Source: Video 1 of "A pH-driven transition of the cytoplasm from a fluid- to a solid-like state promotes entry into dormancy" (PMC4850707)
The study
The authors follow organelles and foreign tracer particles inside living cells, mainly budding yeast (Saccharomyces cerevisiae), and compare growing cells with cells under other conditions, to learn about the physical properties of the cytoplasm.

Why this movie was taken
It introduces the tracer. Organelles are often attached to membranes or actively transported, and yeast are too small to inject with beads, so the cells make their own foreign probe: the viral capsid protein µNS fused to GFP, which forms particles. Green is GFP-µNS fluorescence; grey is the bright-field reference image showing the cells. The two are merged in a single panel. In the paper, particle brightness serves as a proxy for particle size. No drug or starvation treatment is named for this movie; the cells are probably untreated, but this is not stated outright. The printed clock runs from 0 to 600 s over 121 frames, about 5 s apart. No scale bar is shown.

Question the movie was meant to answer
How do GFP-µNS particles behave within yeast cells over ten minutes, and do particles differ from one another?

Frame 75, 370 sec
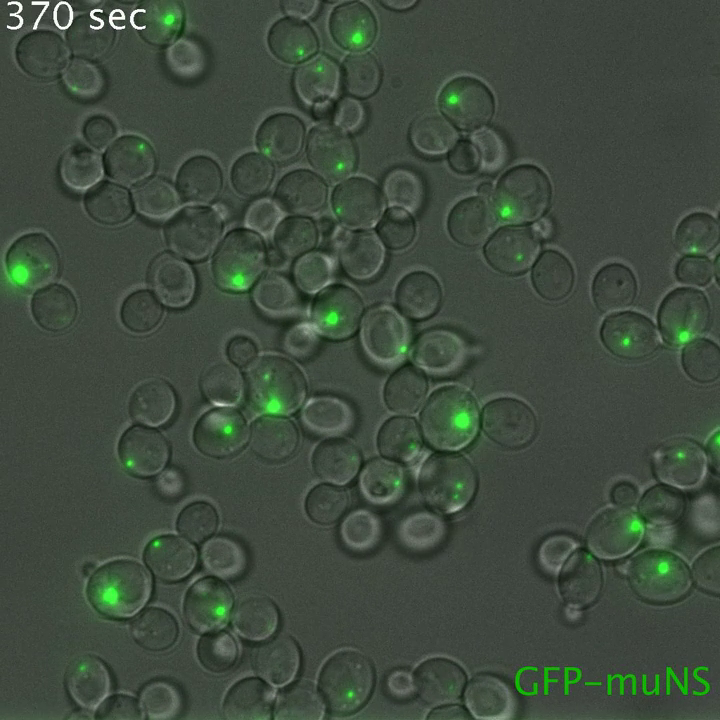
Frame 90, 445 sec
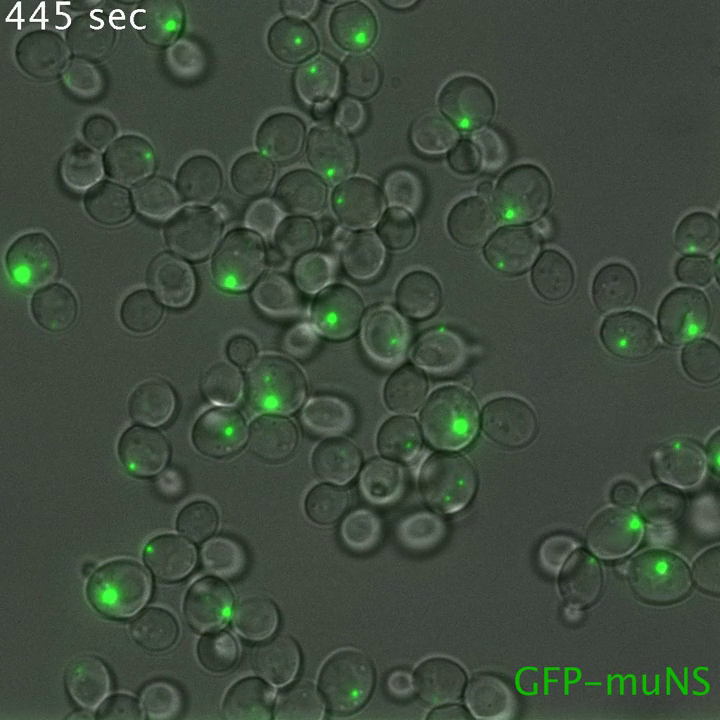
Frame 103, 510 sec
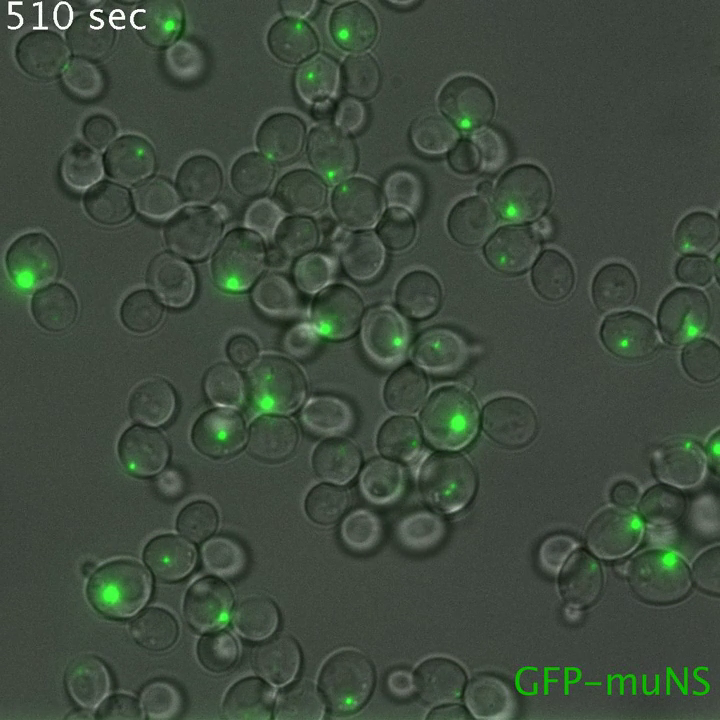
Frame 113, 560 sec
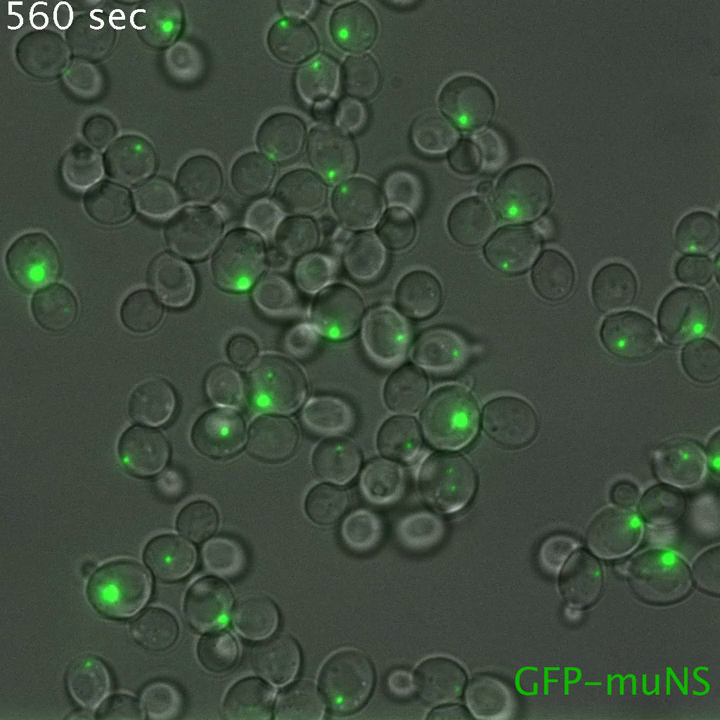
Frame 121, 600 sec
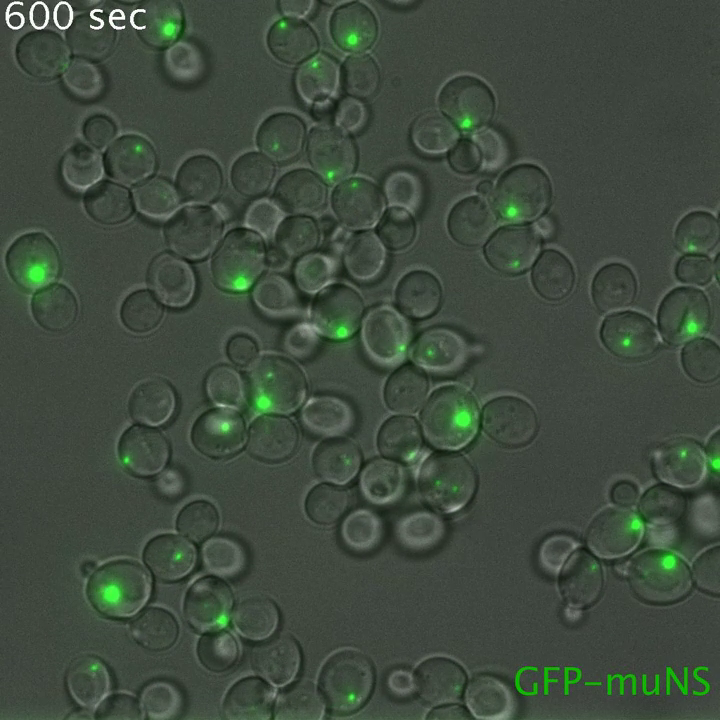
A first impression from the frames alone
A bright particle runs to the junction with the smaller neighbours and then stops for the rest of the movie. Seen: the particle stays in the upper-left part of its cell early on, travels to the lower edge between about 375 and 445 s, and then stays almost fixed for about 155 s where its cell meets the smaller neighbours. The notes describe the run but not the arrest. Inference: it may have become lodged at a bud neck too narrow or too organised for its size, or docked on cortical ER or membrane. The same particle would then switch from mobile to held, which size alone cannot explain. It may also simply rest at the edge by chance.

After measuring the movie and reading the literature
A particle changes corner but never stops jiggling
A glowing particle drifts around what looks like the yeast cell's vacuole into another corner and stays there for the last two and a half minutes, but it keeps jiggling in steps about as large as before, so nothing shows that it was caught or docked.

What cannot be decided comes first. This is one event in one cell, with no marker for vacuole, cortex or septin and no depth information, so its cause is untested.

The move is real. The particle wanders on the left of a large pale body, probably the vacuole, for 75 frames, travels 22.5 px along its rim in frames 76-90, and stays at the lower edge to the end. Drift and brightness do not explain it.

The stop is not. The first reader named unchanged steps as a refutation, and they are close to unchanged: median 2.31 px before and 1.95 px after; p = 0.22, or 0.20 with time order kept. A KS test does find a narrower spread (p = 0.04). The same particle was much stiller earlier, at the left edge of its cell (frames 10-20 and 53-71). What does fall is the range over 150 s: the last 31-frame window is tighter than all 46 before the run.

A bud neck is unsupported: the wall below is closed, a gap follows, and none of the three neighbours gains signal. A shallow pocket between vacuole and wall fits better. The jiggle is elongated along the rim to within about 5 degrees, and the estimated gap is about 14.5 px against about 18.8 px earlier. But the stillest spells lie in the wider part, so gap width alone does not set mobility. I lower the pocket to about 60% and leave a loose tether at about 20%.

Quiet spells are common: 17 of 27 tracks have a window this tight, and 4 of 27, this one included, show a run then a stay under cut-offs set after seeing it. In most other tracks steps shrink in the quietest window (median ratio 0.73, here 0.91), so they are not all alike. The run is the most direction-persistent of 13 comparable moves (0.54), and a crude memoryless simulation rarely gives run then stay (0.5%); slow flow or actin may contribute (untested).

Videos 3 and 8 are too sparse to test this. The paper plots restricted tracks, pooled subdiffusion and a wide per-particle spread, but not this event. Vacuole volume limiting yeast cytoplasm is known (PMC4811765). What remains is one particle whose range, not its step, changed. Low interest.

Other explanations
1. Lodged at a bud neck (about 2%). FOR: it faces the small lower cell. AGAINST: a closed dark wall and then a gap are seen at the lower edge early and late; the particle rests about 9-10 px short of the wall; 0 of 3 neighbours gain green signal. An old closed division site is possible.
2. Loose hold by cortical ER, membrane or an elastic tether (about 20%). FOR: bounded MSD; last 31-frame range lower than 46 of 46 earlier windows. AGAINST: steps unchanged; jiggle lies along the rim. A tether lying along the rim would look the same; no marker.
3. Active transport or cytoplasmic flow for the run, then chance rest (about 15%). FOR: lag-1 direction correlation 0.47 in frames 76-90; at its strongest 15-frame stretch 0.54, highest of the 13 tracks with a move of at least 20 px (range -0.22 to 0.54). AGAINST: one run chosen after seeing it; free-walk P = 0.016 uncorrected. No drug test for this event.
4. Imaging artefact (about 3%). Drift, duplicates, bleaching and frozen video were checked. Stacks were sum-projected if recorded, so depth motion is hidden.

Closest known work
Nearest: PMC4850707 (source, opened): same particles; restricted 10-min tracks, pooled subdiffusion and wide per-particle spread. Left as new: only that one particle's range changes within ten minutes while its 5-s step does not.
PMC4811765 (passages read): the yeast vacuole takes about 0.25 of cell volume in growing cells and 0.40 in starved cells, reducing space for diffusing molecules. Same idea; differs: population data on mRNPs and chromatin under starvation.
PMC4347614 (passages read): passive escape through a neck about 1 um wide, with retention sites; theory, and no open neck is seen here.
PMC9996311 (passages read): muNS mobility in budding yeast under glucose loss; no pocket or junction event in those passages.
PMC10027447 (passages read): wide spread of GEM diffusion in fission yeast, sub-second scale.
PMC3237388 (Hsp104 aggregate motility): tried, not in the open collection; not used as a test.

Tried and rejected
First peak search used a box cutting off the cell; discarded. The whole-movie vacuole circle fit locked onto the wrong outline in many early frames; its apparent swelling at frames 78-87 was not reproduced by independent edge radii, so no claim of pushing. The simulated crescent walk used hand-drawn geometry and memoryless steps; kept as evidence against pure memoryless diffusion, not as a p-value. The run-then-stay cut-offs (20 px; 2.6 px) were set after seeing this event, so 4 of 27 is descriptive. Pauses at junctions versus free edges were viewed unblinded and crowding leaves few free edges, so that refutation test was not completed. The vacuole-gap test covers 1 cell; it was not extended to the other tracks. Video 3 displacements cannot test a 70-s run.

